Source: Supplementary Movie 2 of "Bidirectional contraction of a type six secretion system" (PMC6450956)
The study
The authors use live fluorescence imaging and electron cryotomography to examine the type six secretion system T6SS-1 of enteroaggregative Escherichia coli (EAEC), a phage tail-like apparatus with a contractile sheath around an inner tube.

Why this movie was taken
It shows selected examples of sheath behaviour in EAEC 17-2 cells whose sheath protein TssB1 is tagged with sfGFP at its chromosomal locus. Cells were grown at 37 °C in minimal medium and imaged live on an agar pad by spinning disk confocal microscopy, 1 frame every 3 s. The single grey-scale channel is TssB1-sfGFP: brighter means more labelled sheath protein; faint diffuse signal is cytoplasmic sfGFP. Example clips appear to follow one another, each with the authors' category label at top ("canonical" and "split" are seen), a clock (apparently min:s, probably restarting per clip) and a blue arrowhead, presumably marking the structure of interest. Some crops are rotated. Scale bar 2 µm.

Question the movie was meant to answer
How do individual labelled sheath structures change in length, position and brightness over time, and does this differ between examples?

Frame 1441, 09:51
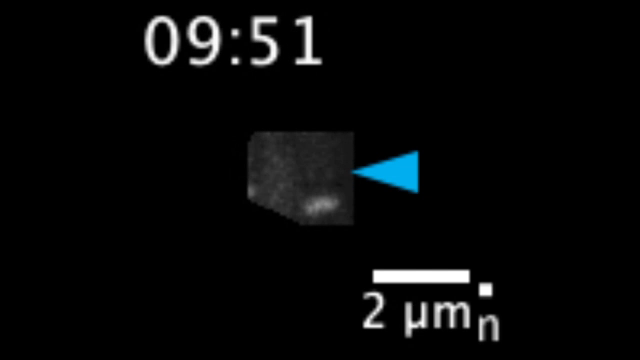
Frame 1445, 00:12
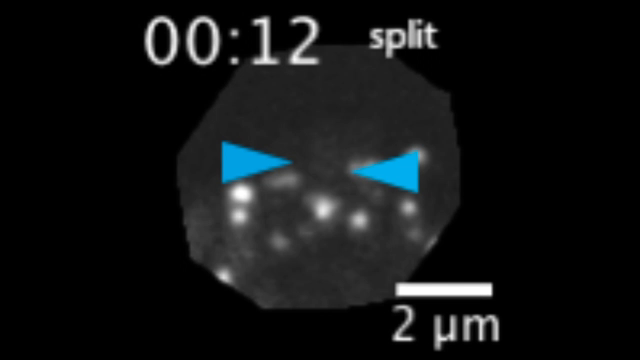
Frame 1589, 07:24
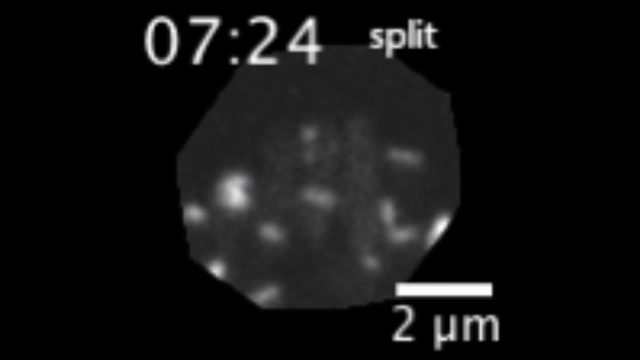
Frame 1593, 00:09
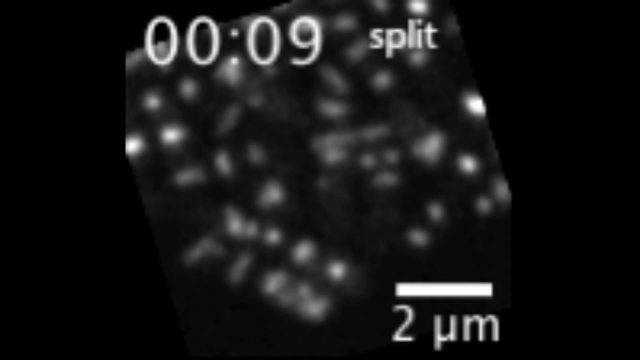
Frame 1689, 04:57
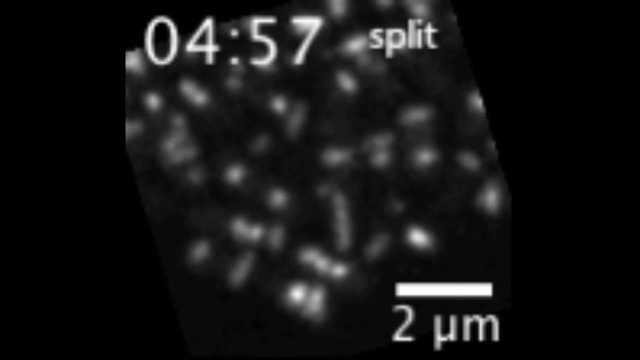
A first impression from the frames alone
A complete sheath breaks into two spots within one sampled interval, each near a former end. Seen: a continuous rod of 0.65-0.8 µm is replaced within 9 s by two spots about 0.5 µm apart on the same axis. Neighbouring rods stay put, so drift is excluded. Inference: both ends were held and the sheath lattice failed between them. That requires the distal attachment to be as strong as the sheath and implies the tube is not driven out normally. Alternatives are two sheaths grown end to end, or contraction starting at both ends at once.

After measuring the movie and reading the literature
Secretion sheath splits and contracts toward both ends
A spring-like bacterial weapon spanning the cell is replaced by two pieces, one near each side of the cell, between two images, and this is a headline result of the paper the movie comes from.

What cannot be settled comes first: contraction is much faster than the 3 s frame interval, so these movies cannot show whether the sheath breaks before it contracts. Anchor strength and the fate of the inner tube are also untested here.

The type six secretion system is a contractile sheath around a tube. In the usual picture it shortens towards the end where it began to grow. The first reader saw marked rods replaced by two spots and inferred that both ends were held while the lattice failed between them.

The observation is right. All five author-marked split events I examined, three here and one each in Movies 1 and 3, end as two pieces. In four of five the change is a single step: within 9 s in clips A, B and C, and within 3 s in Movie 1. Spot separation is 0.77-0.87 of the rod length in the four that could be fitted. A snap without shortening would give about half; contraction of each half against its own end about three quarters. Fluorescence is conserved in three of four; in B it rises, probably from a neighbour. Drift is at most 0.01 µm, and eight of eight readable canonical or opposite clips give a single spot. The fifth event, a spheroplast, differs: the pieces are unequal, and a gap is open about 9 s before the distal piece reaches the far end.

The interpretation is partly right. Holding at both ends fits the geometry and the paper's mutants: splits fall from 21% to below 4% when TssA1 is truncated or TagA removed. Tomography shows spanning, often bent sheaths, but they are a minority (11 of 52 wild type, 32 of 135 in the non-contractile mutant), and one of 16 non-spanning wild-type sheaths is also bent. Sheaths joined end to end are unlikely: growth is one-way in three of five events, unclear or untraced in two. The authors favour a second trigger at the distal end. A break that precedes contraction is not excluded; the spheroplast hints at it but fits release or sliding equally.

None of this is new. It is the title result of the source paper, counted at 16.6% of 593 events and 0% in V. cholerae, with kymographs in Fig. 1c and Supplementary Fig. 1e. The reader's proposed tagA comparison and tomography of extended sheaths are largely there; tomography of broken, contracted sheaths and millisecond imaging are not in what I read. Later work still calls the role in secretion unclear. Real, explained in outline, already reported.

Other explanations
1. Contraction triggered at both ends, middle torn as a result (authors' model; TssA1/TagA as alternative baseplate). For: losing distal factors lowers opposite and split events together. Against: no timing evidence. About 60% within the main account.
2. Break first, the anchored pieces then contract (first reader). For: in Movie 3 a gap is open at frame 445 before the distal piece reaches the end at 448; one event, and release or sliding of the piece fits equally. Against: 4 of 5 events show no intermediate. About 30-35%; not excluded.
3. Two sheaths grown end to end. Against: growth is one-way in A, B and Movie 3 (3 of 5). C starts within the later rod and is unclear; Movie 1's growth was not traced. About 4%.
4. Two unrelated sheaths replacing the rod, or focus or drift. Against: same axis, signal conserved in 3 of 4, drift at most 0.01 µm. About 2%.
5. Splice artefact. Against: clock continuous and no frame-difference jump; Movie 1 shows it too. Under 1%.

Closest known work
PMC6450956 (source, opened): nearest; the same events, counted, with mutants and a model. Left as new: only my measurements (separation ratio, signal conservation) that agree with it.
PMC6745524 (opened by keyword): cites these as contraction of part or all of the sheath toward the distal end, TagA-dependent; secretion unclear. Its cited breaking of over-long sheaths in tagA mutants is a different kind of breaking.
PMC7896307 (opened by keyword): TagA clamps the far end; without it sheaths break or float. No split data in passages read.
PMC7545191 (opened by keyword): V. cholerae TssA-TssM-TagA; no split events in passages read.

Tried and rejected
Two growth origins: unlikely in 3 of 5 events, unclear or untraced in 2. Gap as noise: midpoint drop far exceeds frame scatter. Drift: at most 0.01 µm. Splice: none. Break without shortening: separation too large in 4 of 4. Outer edges moving outward after the split (A 0.74 to 0.85-0.89 µm): not pursued, since blur moves the half-maximum of short bright spots outward. Failed: Movie 3 two-spot fit; automatic event picking in B and C; first bystander measure; first clip-B profile, which ran into the arrowhead (redone). A neighbouring Movie 1 rod I traced did not split.

